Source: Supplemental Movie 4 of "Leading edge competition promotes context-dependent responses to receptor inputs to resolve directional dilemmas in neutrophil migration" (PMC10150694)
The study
The authors let HL60 neutrophil-like cells migrate towards the chemoattractant fMLF in microfluidic channels (6 µm wide, 3 µm high) with symmetric bifurcations around oval obstacles, and test how a cell with two competing fronts settles on a direction, using light to activate a receptor locally.

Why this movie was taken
It is an example of the "continuous stimulation" competition assay. The differentiated HL60 cell expresses parapinopsin, a light-activated Gαi-coupled receptor, and a tdTomato/tdKatushka2 FRET sensor for Cdc42 activity. Left panel: registered sensor fluorescence (grayscale). Right panel: computed FRET ratio within the cell mask, colour scale 0.91 (blue, low) to 1.08 (yellow, high). The magenta circle marks 407 nm light pulses, aimed automatically at the left front every 3 s; the protocol starts them once both fronts extend at least 2.2 µm past the obstacle apex. Before that, the cell is unperturbed. Channel walls and obstacle are not drawn. Images every 3 s; printed clock 0 to 159 s; scale bar 25 µm.

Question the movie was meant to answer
How do the cell's shape, direction and Cdc42 activity behave before, during and after it meets the bifurcation, with receptor stimulation at the left front?

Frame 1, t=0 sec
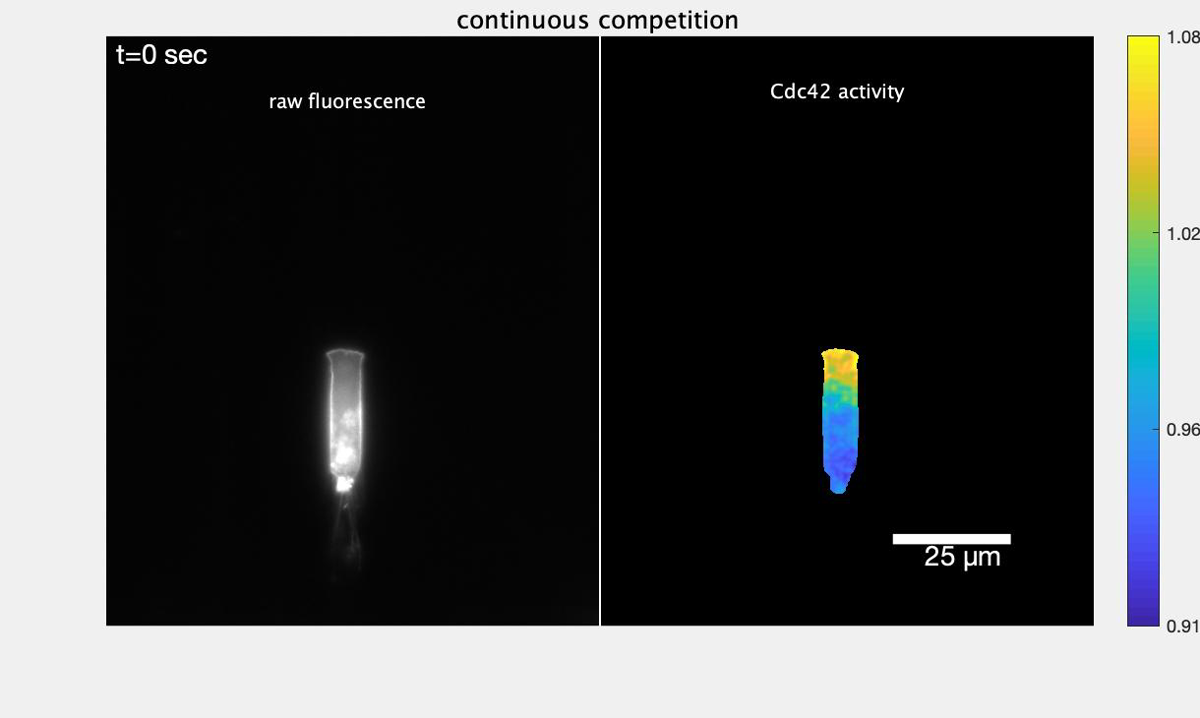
The HL60 cell is crawling up a straight channel as a fully polarized neutrophil-like cell with a single front. In neutrophils generally, fMLF receptors signal through Gαi to Cdc42 and Rac, which drive branched actin assembly at the leading edge, while RhoA and myosin II contract the rear; each module tends to exclude the other, so one front normally dominates. Here the Cdc42 sensor shows that polarity directly: activity is highest across the whole width of the blunt leading edge, falls off within roughly the first third of the cell, and stays low through the body and tail. The narrowed rear trails thin strands, probably retraction fibres or membrane tethers left as it detaches. The brighter sensor fluorescence toward the rear probably reflects a thicker cell body and internal membranes, so it should not be read as activity, which the ratio reports.

The front flares slightly beyond the body's width, perhaps because it is just reaching the widening before the obstacle. The obstacle should split this one front into two that compete within the same cell. Parapinopsin will then let light add Gαi input to the left front, testing whether a local receptor advantage decides the winner. No light pulse is marked yet, so this polarity is the cell's own, unperturbed state.

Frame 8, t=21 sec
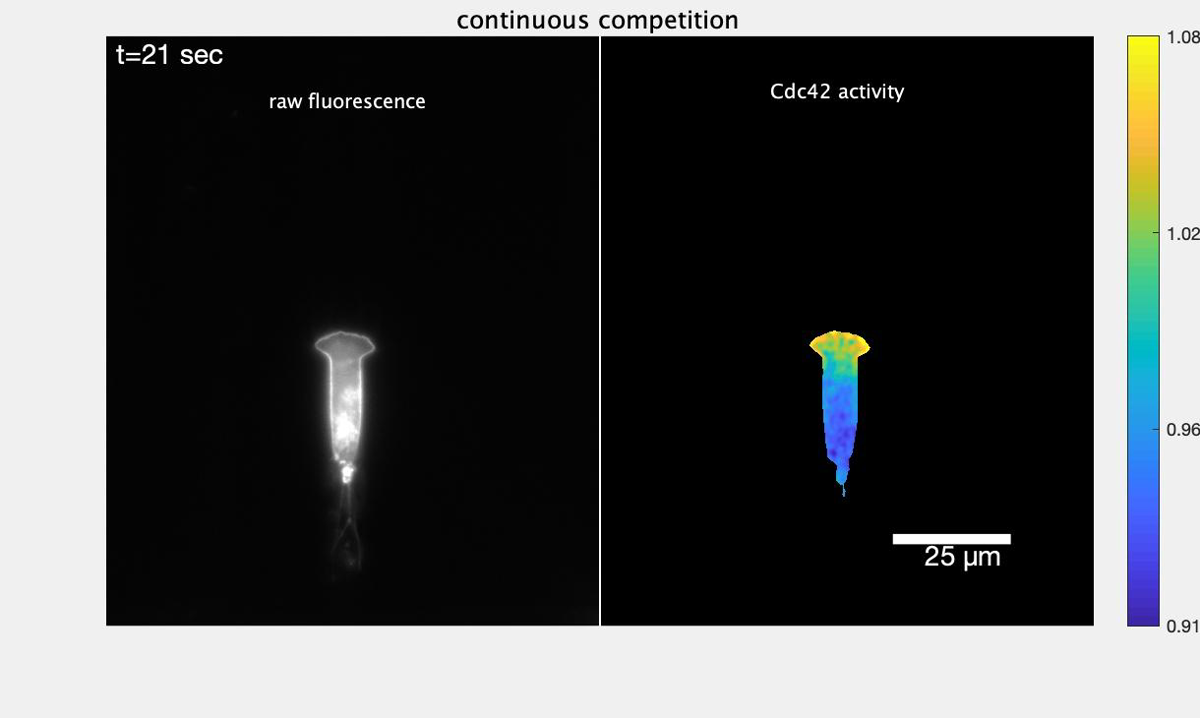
The cell pushes its single front into the widening before the obstacle and spreads sideways, as expected if branched actin drives the membrane outward wherever the walls no longer confine it. The leading edge broadens from about 8 to 13 µm while advancing only about 4 µm. The flare grows steadily and nearly equally on both sides, confirming the earlier guess that the cell was reaching the junction.

Cdc42 activity follows the expanding edge: it is now concentrated in the fan-shaped front, strongest along the rim and at both lateral corners, and has declined in the neck behind. The corners may be where two fronts will form, but the edge is still continuous and convex, so this is one broad front with no evident left or right bias. The low-Cdc42 rear tapers and moves forward by about 4 µm, keeping pace with the front and still trailing strands, probably through myosin-driven contraction pushing cytoplasm forward. No light pulse is marked, so this symmetric spreading is the cell's own behaviour.

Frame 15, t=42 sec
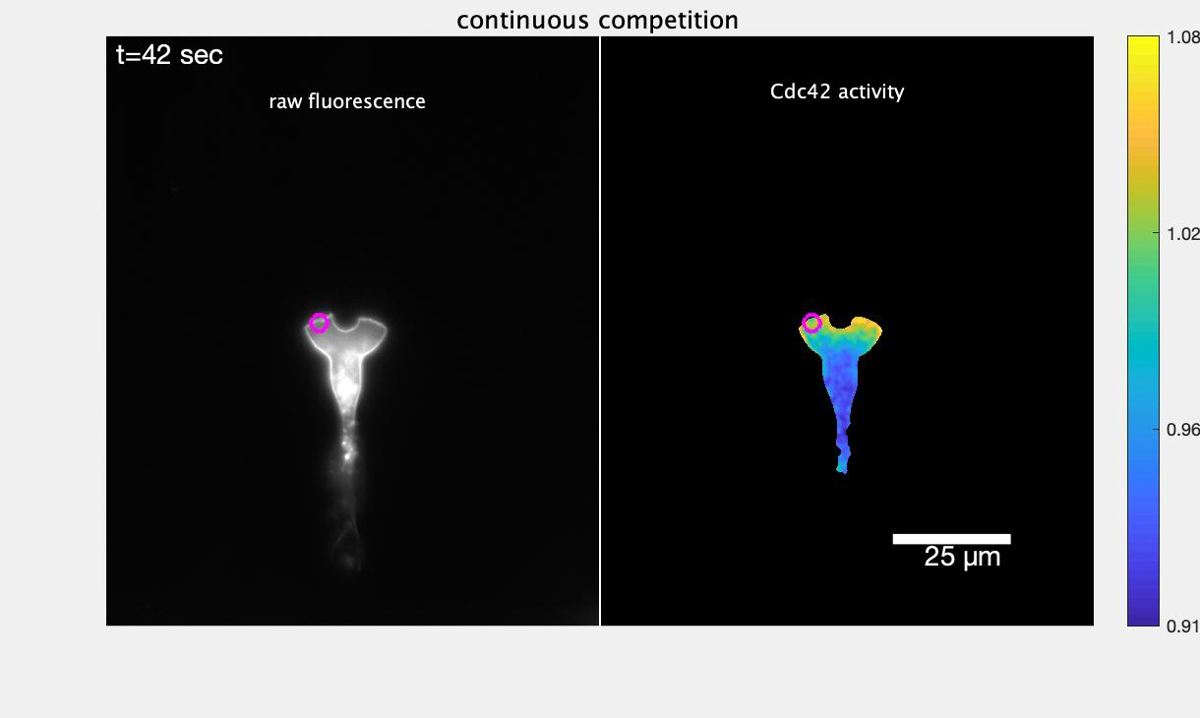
The obstacle splits the cell's single front into two by physically blocking its centre. The middle of the leading edge stalls and becomes a notch from about 30 s, while both flanks keep advancing around it, spanning nearly 18 µm by 42 s. Cdc42 activity divides with the shape: it stays high along the rims of both lobes and is lower in the cytoplasm joining them behind the notch. The corners that were already active at 21 s have thus become the two fronts, probably because actin assembly and Cdc42 sustain each other where membrane can still advance.

The fronts grow almost evenly, sharing one low-Cdc42 body that narrows into a long, beaded tail as its contents move forward, probably squeezed by myosin. Strands behind it stay almost in place, consistent with attached tethers.

The first marked light pulse on the left front appears only at 42 s, so the split was unperturbed. No response can be judged yet; the right front remains at least as active.

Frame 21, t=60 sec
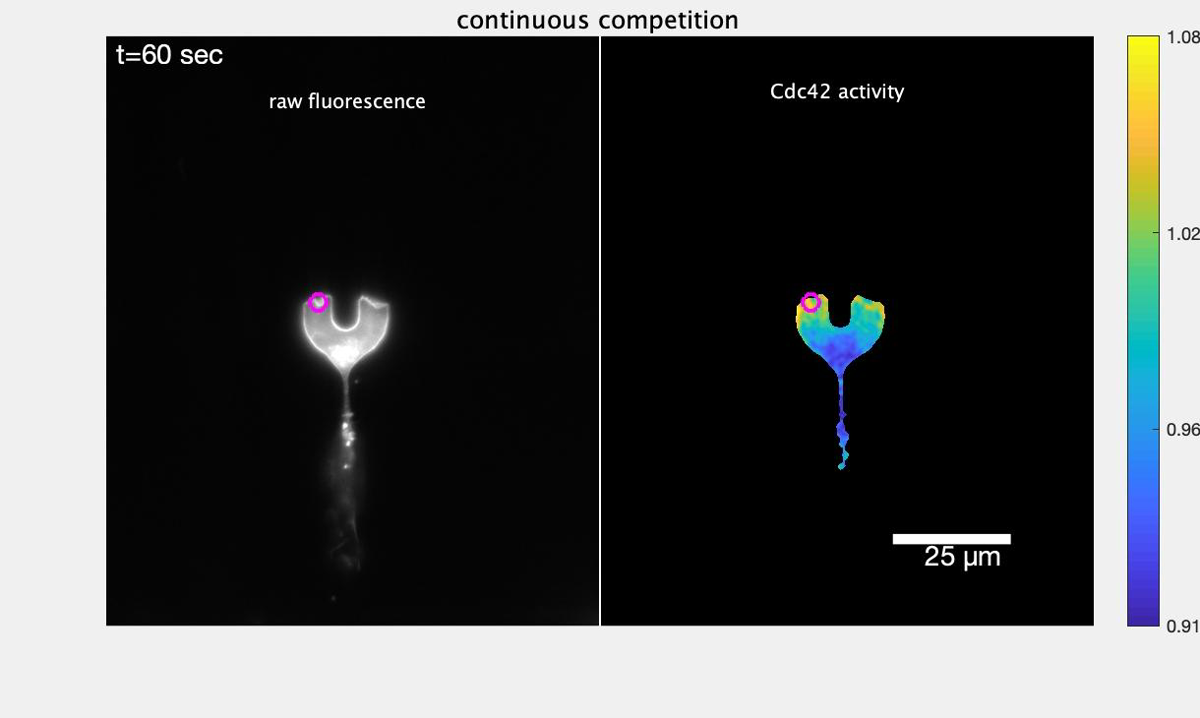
The cell has pulled its body up to the fork and is now a Y whose two fronts compete on nearly equal terms. Both arms lengthen by about 4.5 µm (roughly 0.25 µm/s) along the obstacle, whose apex holds the cytoplasm between them in place. The rear of the main body moves faster, about 8 µm, emptying the tail into a thin tether while its beaded end barely moves. This fits myosin-driven contraction pushing cytoplasm forward into both arms, with the tail still attached.

Cdc42 activity stays highest near the two tips and lowest at the junction, so the rear programme now sits between two active fronts. The left front, initially no stronger than the right, becomes more active around the pulsed site, while the broad activity on the right shrinks to patches by 60 s. That suggests a small shift toward the stimulated side, but the right front fluctuates and still advances at the same pace. Eighteen seconds of added Gαi input have therefore not yet produced a winner.

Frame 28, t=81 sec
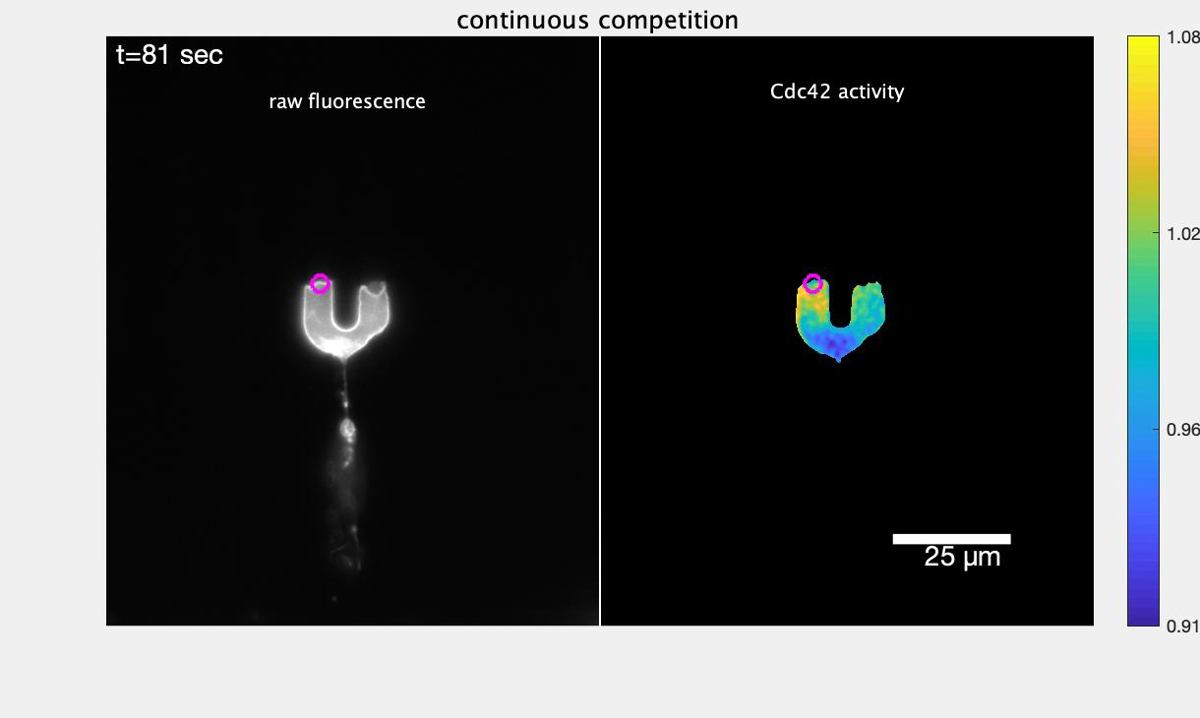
The cell is still undecided in shape, but its signalling stays tilted toward the stimulated side. Both arms lengthen by about 3 µm over 21 s, roughly 0.15 µm/s compared with nearly 0.25 µm/s before, so neither front has retreated and both have slowed. They may be sharing a limited supply of membrane or actin machinery, or pulling against each other through membrane tension, which is known to act as a long-range inhibitor of actin assembly in neutrophils (PMC4900667).

The small left lead in Cdc42 activity that appeared by 60 s persists in every frame, including inside the arm away from its edge. Both fronts brighten at 69 s and dip at 75 s, but the low-activity rear shifts slightly the same way, so part of this flicker may be a whole-cell fluctuation or measurement noise. By 78–81 s the left arm is active well behind its tip while the right is weaker and patchy. This fits local Gαi input sustaining the left front, though spontaneous drift remains possible. The right arm's tip turns ragged, and from about 72 s its lower outer flank draws inward, perhaps an early sign of contraction there before its front stops advancing.

The low-Cdc42 rear rounds up against the fork as its contents move into the arms. The tail drops out of the ratio mask, but a thin tether still joins it to the body, so it has not clearly detached.

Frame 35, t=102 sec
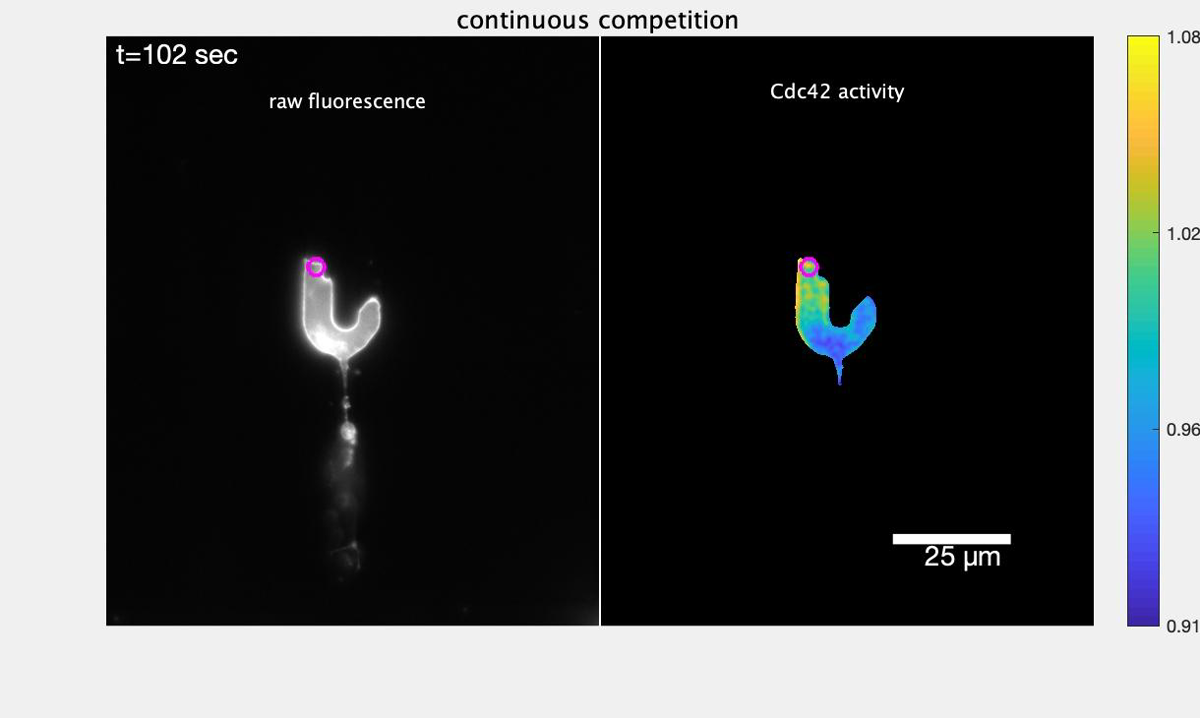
The cell has broken its tie in favour of the stimulated left front, and the right front is turning into a retracting rear. The right arm still gains about 1 µm until 87 s, while its outer flank peels away from the channel wall and its ragged tip rounds up. Its tip Cdc42 activity steps down at 84 s, then falls to nearly the level of the body between 90 and 96 s. The arm begins to shorten in that same window and has pulled back about 4 µm from its peak by 102 s. Front signalling therefore weakens before the tip retreats, but flank contraction is already under way and most of the Cdc42 loss coincides with shortening, so the movie does not show which drives which. RhoA and myosin probably take over there; neither is imaged here, but in another cell of this study labelled myosin brightens along the outer flank of the losing arm as it retracts.

Left Cdc42 activity dips at 90 s, then partly recovers without exceeding its 81 s level, so the asymmetry comes mainly from losing the right front. The left tip advances slowly at first and gains about 4 µm in all, fastest as the right retreats. From about 93 s only its outer half moves on while the half beside the obstacle stays put, leaving a step. Released membrane tension or cytoplasm from the shrinking arm could help. The outcome fits Gαi bias, but one cell cannot exclude a chance win. The tether still anchors the rear, its base now thicker.

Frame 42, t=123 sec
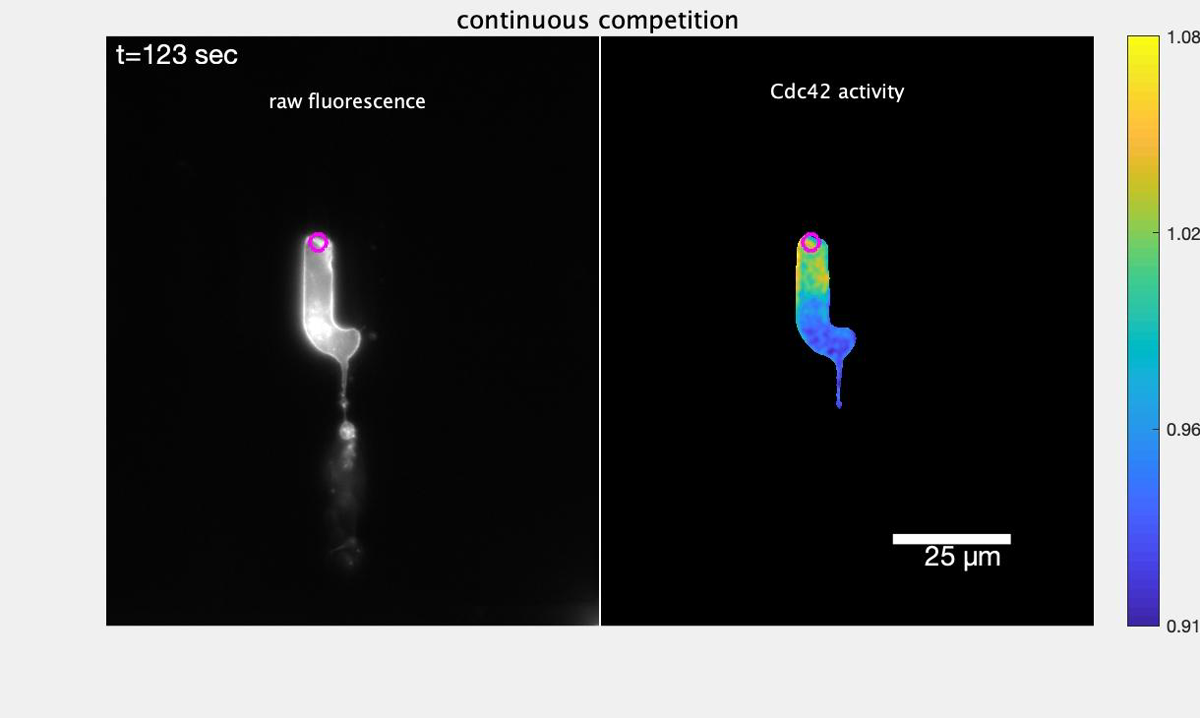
The cell is rebuilding itself with a single front-to-rear axis, the losing right arm now being absorbed into its rear. The right arm shortens by about 6.5 µm to a stub, fastest until about 114 s, while the left tip advances about 5.5 µm at a fairly steady 0.25 µm/s, back to the pace of early competition. Gain and loss are similar while the fork end of the body barely moves, suggesting that cytoplasm and membrane are being transferred from one arm to the other, probably by contraction of the right arm.

Cdc42 activity dips in the left arm around 108 s despite continued pulses, then recovers across its front half, where the narrow, stepped tip has filled out to a blunt edge. The arm's base, fork and stub are now uniformly low, restoring the polarity seen before the obstacle. Because pulses continue, this movie cannot show whether the winning front would sustain itself. The tether still holds the rear, probably delaying its advance.

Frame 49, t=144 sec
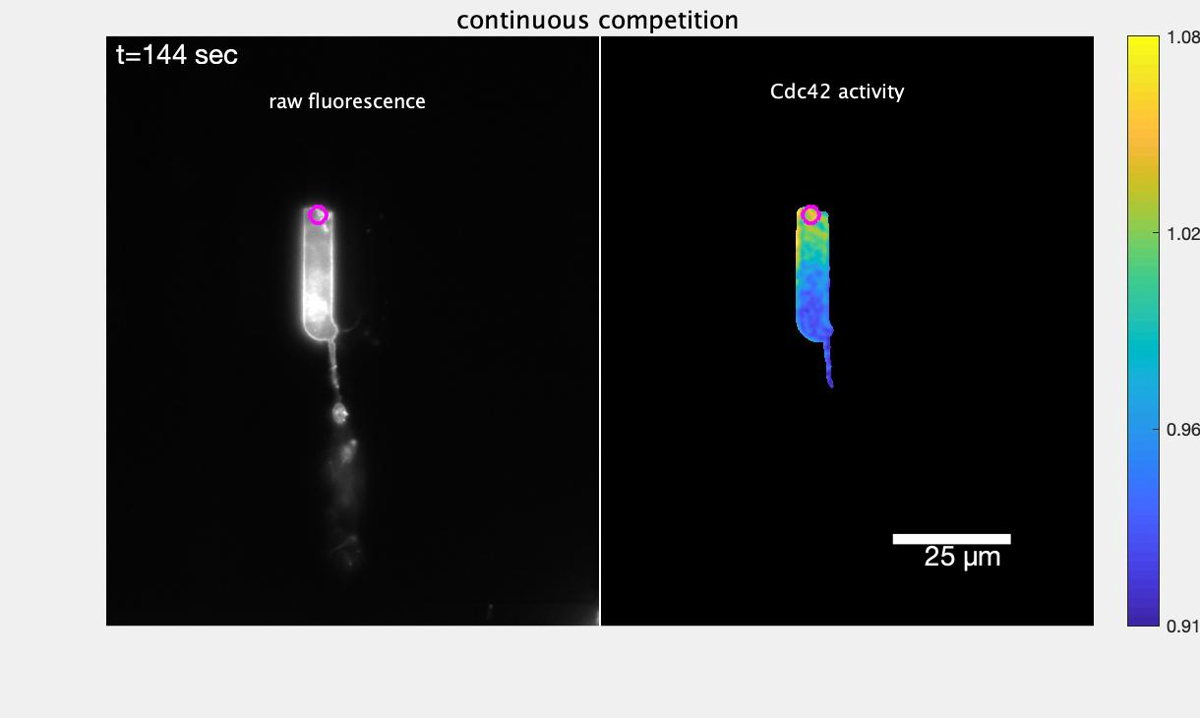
The cell finishes resolving the fork: it absorbs what is left of the right arm and again crawls as a single polarized unit, now inside the left branch. The stub shrinks to a small bulge by about 138 s and is nearly gone by 144 s, leaving a faint strand where it had extended, probably a retraction fibre. The front keeps advancing, by about 6 µm (nearly 0.3 µm/s), and the rear, previously held near the fork, now follows by about 4 µm, so the cell translocates rather than mainly shifting contents between arms.

Cdc42 activity fluctuates in extent but stays highest in the leading third and falls to a low, rounded rear, much as before the obstacle. The tether's nearest bead, almost still until now, is drawn forward about 4 µm while the most distant remnants stay put, suggesting that the cell drags the near tether as its attachments stretch or release. The tether therefore does not stop the rear from moving. Pulses continue, so self-sustained polarity remains untested.

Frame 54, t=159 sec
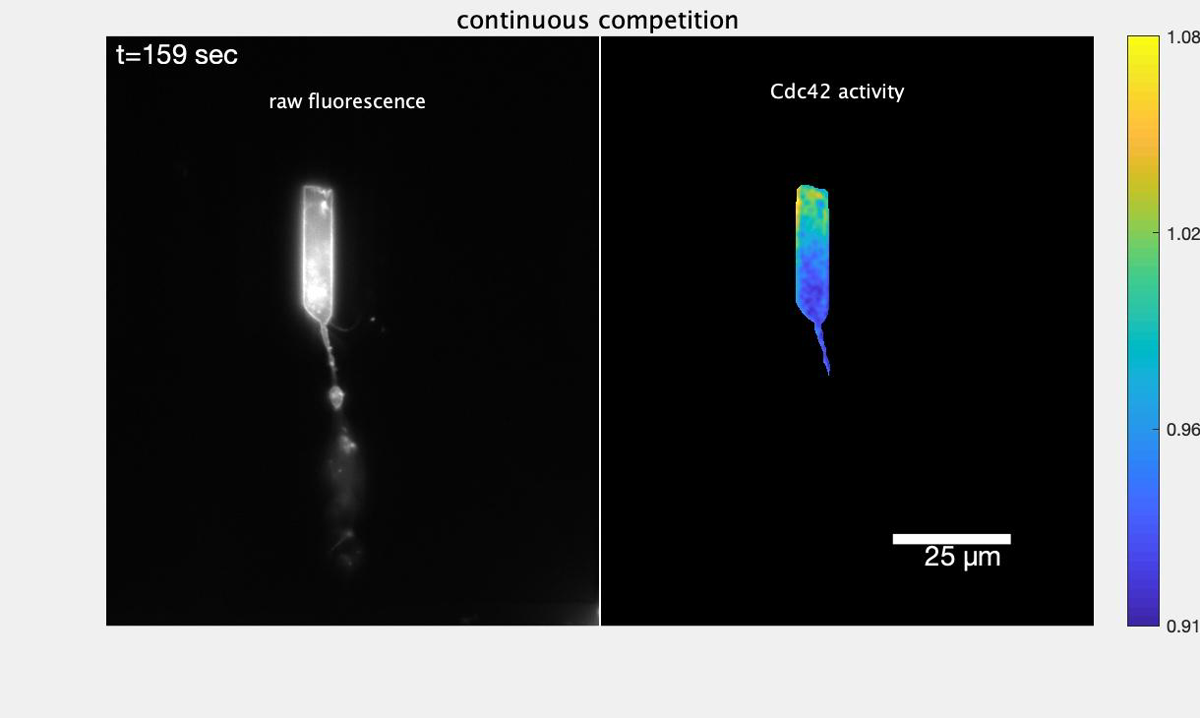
The cell completes its recovery and now migrates as a single-front neutrophil-like cell in the left branch. The last bulge of the right arm merges into the body by about 150 s, leaving only a fine strand. The front advances about 5 µm in 15 s (roughly 0.33 µm/s, slightly faster than before) and the rear follows by about 4 µm. With no second arm left to retract, front protrusion and rear contraction probably work along one axis again.

Cdc42 activity stays graded from the leading edge to a low rear, although its strongest zone fluctuates and is somewhat smaller after 147 s. Steady advance despite this suggests that speed does not simply follow the sensor's peak. The rear tapers into the tether, and the nearest bead moves forward about 3 µm while distant remnants stay put, consistent with the cell pulling against adhesions.

No pulse is marked at 159 s, but one frame cannot show whether polarity persists without light. The movie supports a receptor bias toward the left, while one cell cannot exclude chance.

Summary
In this HL60 cell, the Cdc42 sensor marks the front. Cdc42 is thought to promote branched actin assembly there, while RhoA and myosin, not imaged here, probably contract the low-Cdc42 rear. At 0 s the cell has one active front. It fans out at the junction by 21 s, and from about 30 s the obstacle notches the leading edge, leaving two Cdc42-rich fronts by 42 s, when pulses begin on the left. Both arms lengthen at similar rates to 60 s, then slow together to 81 s while the rear is drawn up to the fork. A small left lead in activity is present by 60 s and persists. The right arm's outer flank draws inward from about 72 s, and its tip stops advancing near 87 s. From about 90 s it shortens while its Cdc42 activity falls to near-body level by 96 s. The left front speeds up as the right retreats. The right arm is a stub at 123 s and is absorbed by about 150 s. At 159 s the cell again has one front and a low-Cdc42 rear, still trailing a tether.

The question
The movie answers the descriptive question clearly. Before the fork, the cell is elongated with one Cdc42-rich front (0 s). At the fork it becomes Y- then U-shaped, with activity in both arms (42, 81 s). Afterwards it follows the stimulated left branch and restores one front-to-rear Cdc42 gradient (123, 159 s). It answers only partly whether stimulation caused this choice. The right front was at least as active when pulses began, and a small, lasting left advantage emerged within about 18 s. That fits a Gαi bias, since Cdc42 peaks in under 20 s when parapinopsin is activated across whole cells (PMC8595684). Such a lead need not decide the outcome: in another cell of this study, pulsed only briefly, a left lead appeared during the pulses and vanished soon after, and the cell turned right. One cell without an unstimulated comparison cannot exclude chance, and near-continuous pulsing leaves self-sustained polarity untested.

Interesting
1. Loss of Cdc42 and retraction of the right arm are tightly coupled, but their order is unclear. Flank contraction is visible from about 72 s, tip activity first steps down at 84 s, and most of the loss accompanies shortening from about 90 s. In the briefly pulsed cell, the losing arm shortens before most of its Cdc42 activity is gone. Confidence is therefore low that Cdc42 loss commits the arm to retract. Imaging RhoA or myosin with Cdc42, and locally restoring Cdc42 in the losing arm, would test this.

2. The two fronts may be mechanically coupled. Both slow from nearly 0.25 to about 0.15 µm/s, and the left recovers as the right retracts. Shared membrane tension, a known long-range inhibitor of neutrophil actin assembly (PMC4900667), cytoplasm or limited actin machinery could explain this, as could wall geometry or tether drag. The timing is clear but the mechanism is speculative. Tension-sensor imaging, or cutting one arm or the tether by laser, could separate these.

3. The cell leaves beaded tail material and a strand from the lost arm. These may be adhesive retraction fibres or migrasome-like structures. Confidence in their identity is low. Integrin and tetraspanin imaging, and channels coated to reduce adhesion, would test this.

